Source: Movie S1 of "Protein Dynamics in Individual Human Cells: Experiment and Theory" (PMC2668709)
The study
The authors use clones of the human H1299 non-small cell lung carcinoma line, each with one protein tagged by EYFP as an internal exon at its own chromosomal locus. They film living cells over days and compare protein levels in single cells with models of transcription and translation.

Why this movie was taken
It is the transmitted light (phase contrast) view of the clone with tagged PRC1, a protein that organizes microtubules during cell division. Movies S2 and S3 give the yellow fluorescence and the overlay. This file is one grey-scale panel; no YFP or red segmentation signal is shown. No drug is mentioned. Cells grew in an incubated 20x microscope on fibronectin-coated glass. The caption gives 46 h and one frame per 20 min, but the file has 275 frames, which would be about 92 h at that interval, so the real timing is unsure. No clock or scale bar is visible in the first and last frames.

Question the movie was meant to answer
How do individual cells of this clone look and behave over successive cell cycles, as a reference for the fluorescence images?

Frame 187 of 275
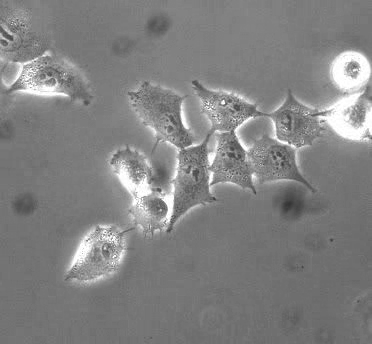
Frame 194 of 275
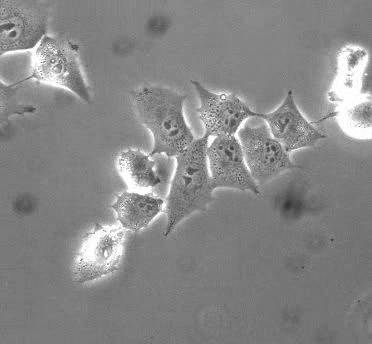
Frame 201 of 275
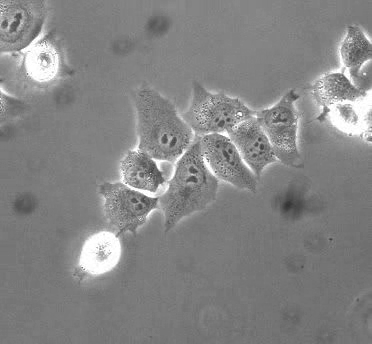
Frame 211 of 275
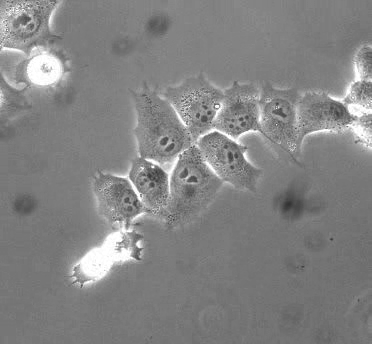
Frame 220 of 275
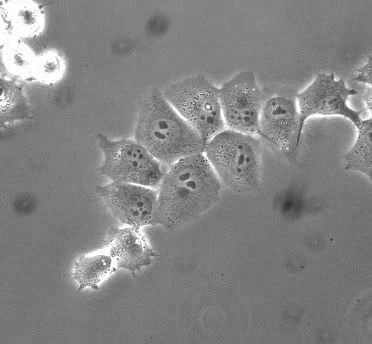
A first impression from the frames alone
Sister cells settle on different nucleolar numbers and keep the difference. Seen: one sister has a convoluted dark nucleolus at 187-196 that becomes a notched body with a bright cleft at 211-220, then a compact oval through 275. Its sister shows several separate round nucleoli throughout, about five or six. In the previous generation the neighbour (curved body plus small ones) and the wedged cell (several round bodies) also differed. Established: nucleoli reform at rDNA regions after mitosis and can fuse. Inference: sisters with similar genomes may differ by chance in rDNA placement and fusion, or by unequal chromosome segregation in this aneuploid line. The notes mention fusion but not lasting sister asymmetry.

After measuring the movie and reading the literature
Sister cells keep different numbers of nucleoli
After one lung cancer cell divides, one daughter has a single large nucleolus plus a small one while its sister keeps about six small ones to the end of the film (1 of 5 sister pairs differing this strongly), which fits earlier work showing that nucleolar number is not inherited.

No test of cause could be run: the files hold no nucleolar marker, 3D stack or chromosome label. What follows is a confirmed observation and an inferred explanation.

The wedged cell divides at frames 168-171. Its upper daughter (C1) shows a branched nucleolus that becomes notched, then a compact oval beside a small dot. Its lower daughter (C2) keeps about six bodies to frame 275. A PRC1-bright midbody lies between them from 177 to 196, so they are sisters. Counts were steady at two and six in three intervals from 205 to 275; the largest body held 82-90% of C1's nucleolar area and 28-35% of C2's. Frames 187-204 are by eye. Such constancy while nuclei turn argues against focus, though one plane can hide small bodies.

This strong difference occurs in 1 of 5 sister pairs here. The other four differ by two in automated count, one of them (A1) inflated by granules. In two other clones it was seen in 0 of 3 pairs, by eye. Over the five pairs, count differences are no smaller than random pairing gives (2.4 against 1.82, P=0.30 for at least this), which five pairs cannot settle. The curved-nucleolus neighbour and wedged cell of the previous generation are also sisters and also looked different.

I favour chance placement of rDNA chromosomes and clustering or slow coalescence of nucleoli. The branched-to-oval change resembles rounding after human nucleoli join, which takes hours, but the joining was not seen. One measurement goes against a simple version: projected area is similar in the two sisters (63 and 71 px2), yet a sphere-based volume proxy gives C1 1.6 times as much as C2 (443 and 276), while the other four pairs match better. C1 may therefore hold more nucleolar material, and its nucleus also measured larger. Unequal NOR segregation, documented in HeLa and LEP cells, or unequal growth remains open, although the cell with fewer bodies is not the one with less.

The source paper does not discuss nucleoli in the passages searched or in Figure 1; its other figures were judged by legend only. The nearest paper read reports that only 19-24% of HepG2 daughter pairs have equal nucleolar number, as random pairing predicts. What remains is one H1299 pair followed for about 88 frames, roughly 15 h if the interval is near 10 min (inferred from cycle length) or 29 h at the captioned 20 min. It is a clear example of a known fact, scored low.

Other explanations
1. Unequal segregation of NOR chromosomes or competent NORs, or unequal nucleolar growth: about 20%. For: C is the one pair of five whose volume proxy is clearly unmatched (443/276), and C1 has the larger YFP nuclear area (719/601 px), although B1/B2 also differ (702/615); competent NORs are often unequally split in HeLa and LEP cells, usually by one, up to 5-6. Against: the cell with fewer bodies has more material, so loss of NORs from C1 does not explain it; projected areas are similar. Not excluded without FISH.
2. Cell cycle stage, C1 ahead and so more fused: about 5%. For: larger nuclear area in C1. Against: already joined at 187, and late PRC1-YFP is lower in C1 (14.7) than C2 (25.5).
3. Focus or projection hiding bodies: about 4%. Against: stable over three intervals while nuclei turn and move. Small hidden bodies are not excluded.
4. Wrong sister assignment: under 1%, from the furrow and the PRC1 midbody.

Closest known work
Nearest: PMC2658736 (opened at matching passages). HepG2-H4-Dendra2, 100 daughter pairs per experiment: only 19-24% had the same nucleolar number, fitting random pairing; HeLa the same; over 67% of LEP fibroblast pairs differed. Same: sisters differ, number not inherited. Left as new: one H1299 pair followed for about 88 frames.
PMC2475583 (opened): sisters receive unequal numbers of UBF-loaded NORs in HeLa and LEP; states nucleolar number is not heritable through mitosis. Interphase nucleoli not followed.
PMC6879204 (opened): human nucleoli coalesce, take hours to round, number falls with the cycle. Sisters not compared in the passages read.
PMC8613291 (not opened; abstract opening): chromatin network retards nucleolar coalescence.
PMC13726607 (not opened; abstract opening): proposes that multi-NOR nucleoli are not fusion events as such, which bears on the fusion inference.
PMC2446408 (meant to be Kalmarova 2008) could not be opened.

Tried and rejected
Looser segmentation counted granules and the juxtanuclear patch; rejected after viewing contours. Lineage inheritance of number (A family two bodies, others many): not supported, since C1 breaks it and sister counts are no closer than random pairs. Few nucleoli marking advanced cells: not supported for this pair by PRC1, though the A cells have few bodies and high PRC1. Sister-matched total amount: not kept, because the area test gave P=0.09 and the volume proxy for C is 443 against 276.

